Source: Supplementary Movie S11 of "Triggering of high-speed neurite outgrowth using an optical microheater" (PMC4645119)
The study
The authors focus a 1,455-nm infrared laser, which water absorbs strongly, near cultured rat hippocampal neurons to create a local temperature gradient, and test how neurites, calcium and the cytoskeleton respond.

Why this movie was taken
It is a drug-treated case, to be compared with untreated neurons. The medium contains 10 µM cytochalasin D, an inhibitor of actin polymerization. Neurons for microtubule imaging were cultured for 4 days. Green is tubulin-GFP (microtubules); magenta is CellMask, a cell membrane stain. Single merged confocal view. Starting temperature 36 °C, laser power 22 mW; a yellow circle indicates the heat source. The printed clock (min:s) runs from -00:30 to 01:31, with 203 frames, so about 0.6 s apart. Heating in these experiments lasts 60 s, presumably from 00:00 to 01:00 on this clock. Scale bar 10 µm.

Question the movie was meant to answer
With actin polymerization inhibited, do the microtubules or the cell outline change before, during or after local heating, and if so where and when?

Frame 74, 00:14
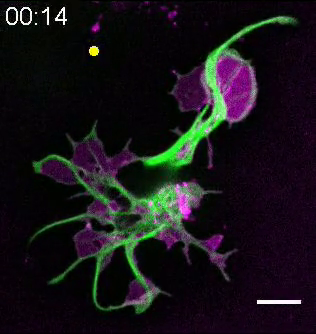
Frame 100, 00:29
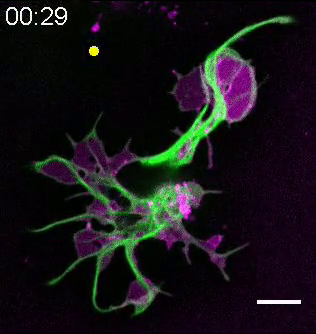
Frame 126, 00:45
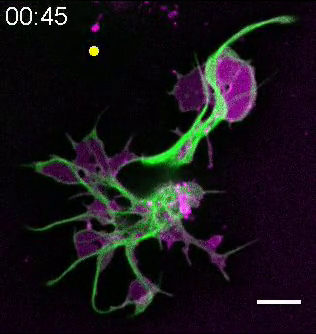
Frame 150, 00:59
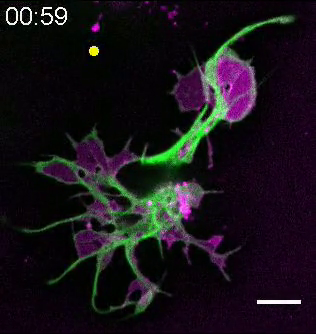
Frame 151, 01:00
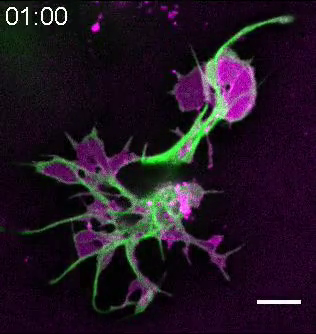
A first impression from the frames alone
New tubulin-bearing processes start one at a time throughout heating, in an order that does not follow distance from the source. Seen: the cells reach the heated state almost at once, yet outgrowths begin near 00:07, 00:18 (two), 00:31, 00:35 and 00:46. The far-side spike and the one beyond the rounded expansion start before the spike at the small lamella, which lies closer to the source. None formed in the 30 s before heating. Inference: heat may raise the chance that a microtubule end breaks through the weakened cortex, so each site is a separate rare event with a waiting time, rather than a graded reading of local temperature. Known: warmth speeds tubulin assembly and motors. The staggered onset is the part that simple acceleration does not explain.

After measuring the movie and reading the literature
Heated microtubule spikes emerge at staggered times
At nine sites on two actin-inhibited neurons in one movie, tubulin-filled spikes emerged or lengthened one after another between about 8 and 51 seconds of heating with no detectable link to distance from the heat, and at one of the nine sites the strand was already separating inside the cell well before its spike came out.

Actin normally holds microtubules back from the cell edge. Here actin polymerization is inhibited and a laser warms two neurons; the paper says temperature stabilises within 2 s. If warming simply sped everything up, spikes might start together or nearest first. The first reader saw them come one by one and proposed chance breakthroughs.

What would decide this is missing. There is one cytochalasin movie, no unheated cytochalasin control, and my attempt to track the interior strand tip failed. The mechanism is therefore untested.

The stagger itself is real. All nine tracked sites, chosen by eye, show sustained onsets between about 8 and 51 s of heating, and none of the nine has one in the 30 s before. No link to distance was detected: rho is -0.18 to 0.01, though nine sites can reveal only a strong correlation and the temperature falls gradually across the cells. A spike 55 µm away starts near 20 s; the blunt end at 26 µm starts near 47 s. The tissue does not drift, and laser brightness steps fall only at 0 and 60 s. Four of the nine are extensions of existing tips, not new processes.

The waiting-time idea cannot be settled. Against it, the small-lamella spike is not idle before exit: a gap between its strand and the main shaft is measurable by 14 s and deepens steadily, and a free-ended strand is visible before it leaves near 30 s. A second site, beneath the centre, looks similar by eye, but its ridge plot shows no clean internal front. For it, seven of nine sites show no resolved precursor, and the one beyond the rounded expansion starts abruptly behind a bright rim. Focus change or straightening may contribute at the faint sites. I prefer broad activation followed by site-specific splaying and travel, at about 45%.

The untreated S10 cell also fills processes with tubulin at different times, though its membrane is active before heating too. Colchicine plus taxol shows no tubulin-filled spikes by eye. The stagger need not be special to cytochalasin.

The paper already shows most of this sequence. Supplementary Fig. S12a marks sites at 20, 40 and 61 s in this very cell, including the far one at 20 s, and Fig. 5d places microtubule-driven change at 20-60 s. I found no onset-order analysis. The nearest outside result I opened is microtubule-driven process formation in actin-impaired S2 cells; growth-cone invasion under cytochalasin is also known. What is left is the measured lack of detectable distance order and one clear internal precursor.

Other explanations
1. Memoryless membrane crossing (first reader), about 30%. For: abrupt starts, no detected distance order, no visible precursor at 7 of 9 sites. Against: P3 clearly, and P7 possibly, move inside beforehand. Untested: waiting-time CV is 0.46 where an unlimited exponential gives 1, but the 60 s window lowers it; a uniform spread is not rejected, p 0.46.
2. Onset graded by local temperature, about 10%. For: the nearest site is first. Against: rho about 0. The test is weak: the paper's 18 mW profile falls gradually over 17-60 µm, and CellMask retained at heating varies only 0.53-0.69 with distance.
3. Existing curved processes straightening or entering the focal plane, about 13% as main cause, likely contributing at P6, P8, P9. For: bending left neurite, fading tips at P1, P5, P9. Against: P2, P3, P4 and P7 advance steadily in both channels and remain after cooling.
4. Display or quenching artefact, under 2%: intensity steps fall at 0 and 60 s, onsets do not.

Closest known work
PMC4645119 (source; opened by passages and figures): same cell and most of the same sites marked by time in S12a; no onset analysis found.
PMC4739764 (opened by passages), nearest outside paper: Drosophila S2 cells form processes when actin is impaired by cytochalasin D or latrunculin B, and the authors attribute early outgrowth to kinesin-1 sliding microtubules against the membrane. Same: microtubule-driven processes with weakened actin. Differs: no heat step or onset timing in the passages read.
PMC2748697 (opened by passages): microtubule invasion of growth cones scored in stained neurons under cytochalasin D. Same: actin removal and microtubule advance. Differs: static, no heating.
PMC11082174 and PMC4805541: search openings only, not opened.
Left as new: the measured onset list with no detected distance order (9 sites, one movie) and one clear internal precursor.

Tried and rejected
First P1 kymograph line missed a curved spike; redrawn in a check. A ridge script failed and was rerun. Automatic tracking of P3's internal tip was erratic and is not used. The P3 outer ridge plot shows some signal shift near the lamella edge at 0-20 s, before the tracked onset, which is ambiguous. Red-channel registration jumped 13 px at laser-on, probably because the drawn dot and the brightness change enter the crop; green shows no drift. P10 and P11 kymographs gave no clean new spike; P12 showed a late side signal near 45 s and was not tracked; a side spike P1b showed a brief signal near 46 s. Distribution tests on nine onsets lack power. A literature search on microtubule-pushed vesicle tubes found nothing closer.

